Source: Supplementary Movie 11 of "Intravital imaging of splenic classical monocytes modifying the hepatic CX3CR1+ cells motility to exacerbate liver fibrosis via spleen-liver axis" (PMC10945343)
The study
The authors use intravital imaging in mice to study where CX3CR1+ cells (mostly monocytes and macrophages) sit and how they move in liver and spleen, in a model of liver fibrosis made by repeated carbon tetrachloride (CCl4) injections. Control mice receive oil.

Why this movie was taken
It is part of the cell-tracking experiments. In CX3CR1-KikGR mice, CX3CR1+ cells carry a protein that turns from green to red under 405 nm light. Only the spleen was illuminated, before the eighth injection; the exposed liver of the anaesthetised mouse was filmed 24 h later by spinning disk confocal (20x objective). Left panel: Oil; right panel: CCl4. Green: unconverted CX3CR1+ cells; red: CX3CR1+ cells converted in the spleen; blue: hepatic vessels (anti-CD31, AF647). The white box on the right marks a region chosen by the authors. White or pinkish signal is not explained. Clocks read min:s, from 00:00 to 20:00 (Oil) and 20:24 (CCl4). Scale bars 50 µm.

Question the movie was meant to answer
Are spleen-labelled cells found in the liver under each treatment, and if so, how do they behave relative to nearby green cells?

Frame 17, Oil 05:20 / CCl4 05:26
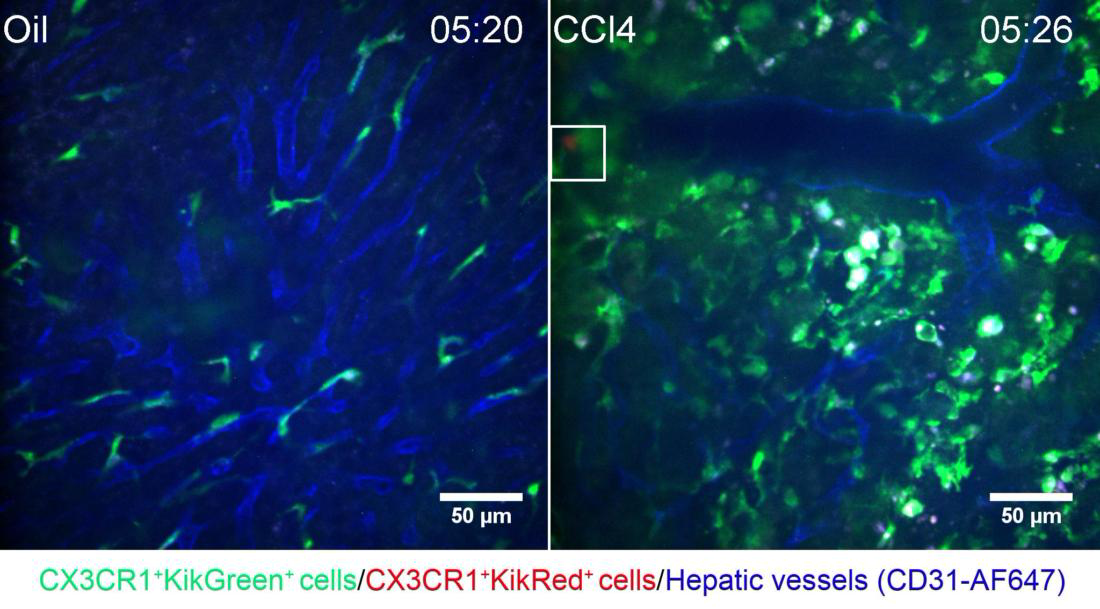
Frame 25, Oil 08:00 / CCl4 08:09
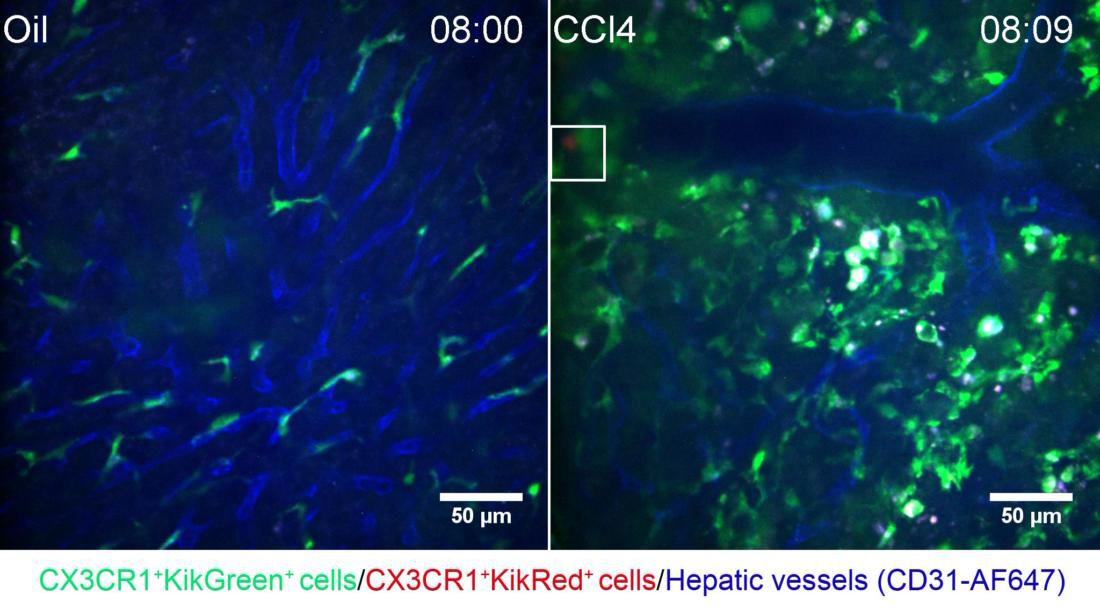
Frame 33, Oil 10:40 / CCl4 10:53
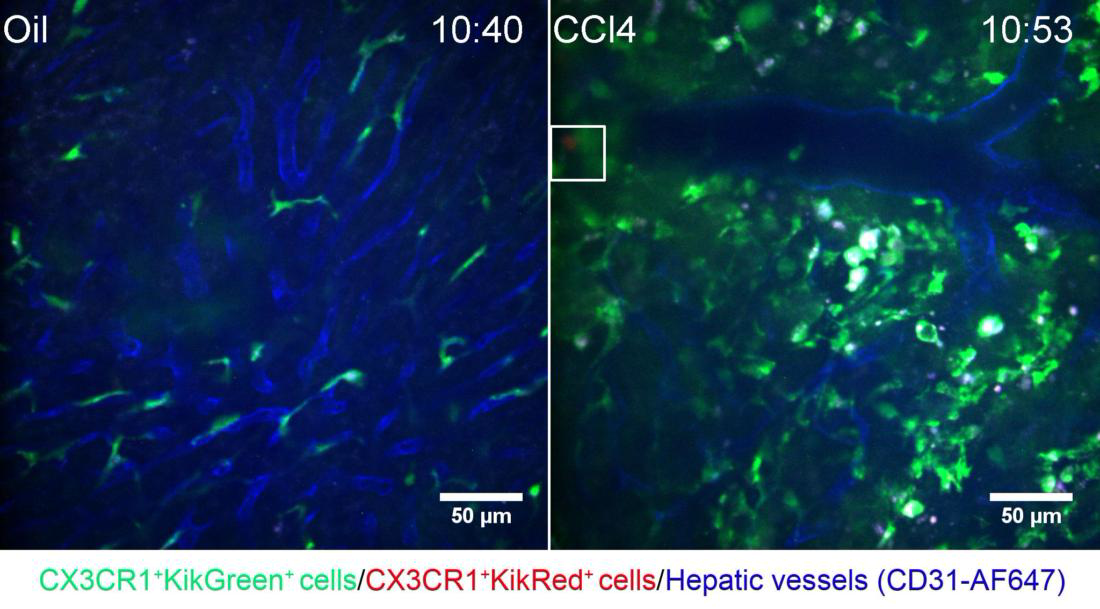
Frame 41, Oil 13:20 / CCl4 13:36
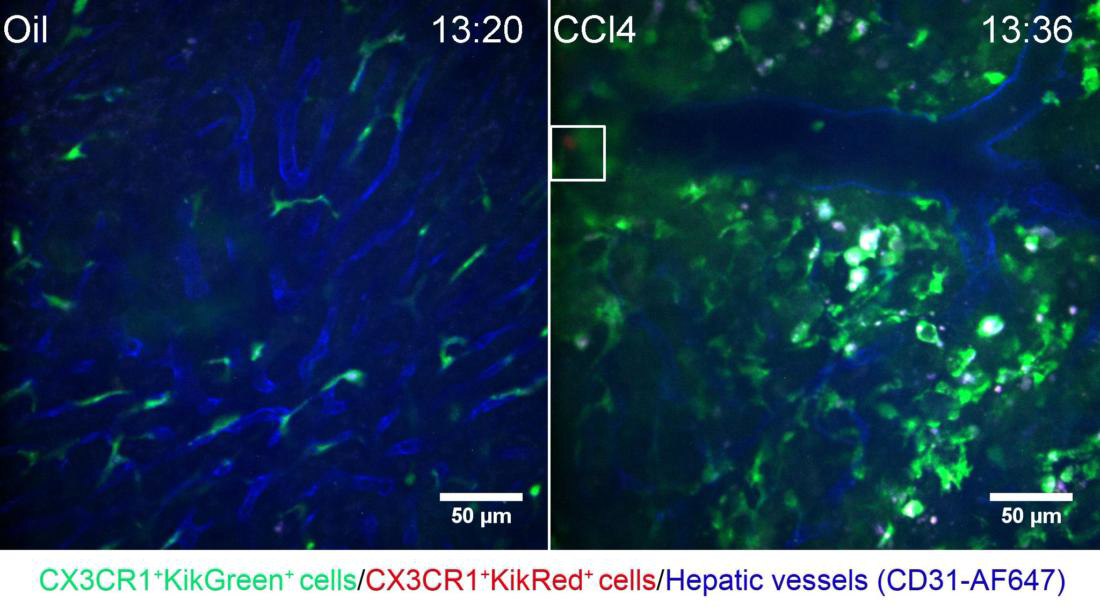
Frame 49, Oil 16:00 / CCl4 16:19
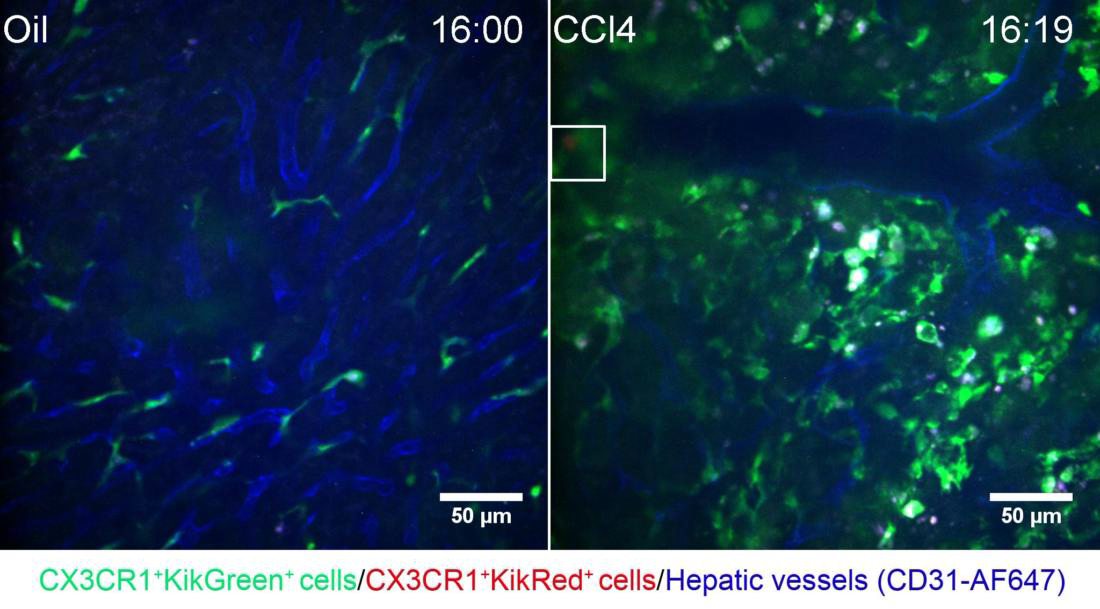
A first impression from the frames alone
Tissue CX3CR1+ cell moves onto a vessel wall and ends mostly on the luminal side without leaving. Seen: an unconverted cell sends a process to the upper branch (from 03:24), its body follows, the tissue part empties by about 11:33, and the signal then bulges to the luminal side and stays compact at the wall to 20:24. Inference: this could be reverse transendothelial migration that stalls on the lumen, which would mean CX3CR1+ cells also exit fibrotic tissue toward blood instead of only being recruited. Rivals: a perivascular macrophage reaching through endothelium, a cell sliding outside a tilted wall, or a second cell arriving as the first leaves focus.

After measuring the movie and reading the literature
Liver immune cell reaches partway into a vessel
In one movie of a scarred mouse liver, one green immune cell crept about 20 micrometres from the tissue onto a stained vessel wall, bulged toward the vessel interior with a thin tail behind it, and then slid partly back; whether it truly crossed the wall cannot be told from a single image plane.

This is one cell in one movie, and the test that matters, a z-stack with a plasma dye and endothelial marker, cannot be run on these files. Crossing of the vessel wall is therefore untested.

What is seen: in the fibrotic liver a green, unconverted CX3CR1+ cell rests in the tissue wedge between two vessel branches for about three minutes. It puts out a process toward the upper branch and its visible body follows, about 23-24 micrometres at roughly 2 micrometres per minute. Drift is below one pixel.

Between 09:30 and 14:00 a green spot grows at the end of the CD31-stained wall while the tissue body fades and the neck between them brightens. This favours one cell over two. A second green cell passes inside the vessel at that moment; the spot was already rising, but by only 2-5 grey levels, so two cells are unlikely rather than excluded. The cell becomes two-lobed, then has a thin tail pinned near the boundary.

How far in did it go? Two measures agree that it left the tissue side, but disagree on the rest. A boundary drawn from the CD31 image puts 87% of signal well inside at 14:57; a straight wall line puts only 33% in the lumen and 61% on the wall, and never more than 41% in the lumen.

The first reader's ending is wrong. After about 18:00 the cell rounds up on the wall and then pushes a lobe to the tissue side; at the end it straddles the wall by both measures. At most this is partial, reversible entry, not a cell stalled on the lumen.

Further evidence against crossing: the CD31 ridge fades at this very spot, and in-plane green fell about fourfold before partly recovering, so the cell moved in depth. Sliding over a tilted wall is about as likely. Blue signal on the cell was uninformative.

There is no second case: 0 of 5 other movies, of which only Movie S1 was a fair comparison, viewed by eye (others).

The paper uses this movie for the boxed red cell (Fig S18I). Its nearest result is a complete exit through a vessel wall in fibrotic spleen (Fig 6I). Reverse migration is known for brain neutrophils and plaque monocyte-derived cells. What is left as new is one ambiguous, incomplete case in liver.

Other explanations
1) Cell stays abluminal, sliding over a tilted or obliquely cut wall (about 0.42, equal to the main reading). For: ridge fades at the spot; intensity dip indicates z motion; most signal is on the wall band by the straight-line measure; ends astride the wall. Against: two-lobed shape with a pinned tail; mean position about 7 um inside the level-set edge at f45. 2) Two cells, one leaving focus and one arriving (about 0.13). For: in-plane signal is lowest at f28-29, a luminal cell passes about 9 um away in f30-31, and the spot's earlier rise is only 2-5 grey levels. Against: neck links body and spot in f30-f34; that cell moves right and fades by about f35. 3) Drift, bleaching or display artefact (about 0.03): drift <0.8 px and smooth green decline. 4) Perivascular macrophage reaching through endlothelium without intravasating: a form of partial crossing, not separable from the main reading here; the retraction favours it over exit.

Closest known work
Nearest, opened: PMC10945343 (source). CX3CR1+ cell crosses a vessel wall into blood in fibrotic spleen; same cell class, model and direction; differs in organ, completed exit and photoconverted cell. Left as new: only one ambiguous, incomplete case in liver. PMC7753044 (opened, passages): neutrophil reverse transendothelial migration imaged live in inflamed mouse brain, described as rare; different cell and organ. PMC4956249 (opened, passages): monocyte reverse transendothelial migration in vitro, and more emigration of monocyte-derived cells from transplanted mouse plaques with JAM-C blockade; same lineage and direction, different tissue. PMC12523990 (not opened; abstract): reverse migration capacity of monocytes in type 2 diabetes. Searches for liver cases gave no match but cover only titles and abstracts of open papers.

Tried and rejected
Blue signal on the cell as a test of contact with injected antibody: result depended on the reference (about -9 to +11 grey levels on the wall cell) and floating cells gave near zero, so uninformative. Straight wall-line estimate (peak luminal share 0.41): not discarded; the blue boundary bends past x=1050, so I added a level-set mask, and the two disagree on how luminal the cell is. Passing luminal cell as source of the wall spot: judged unlikely, not excluded. Upper-wall cell at (932,118) as a second example: it flattens along the wall with no crossing.

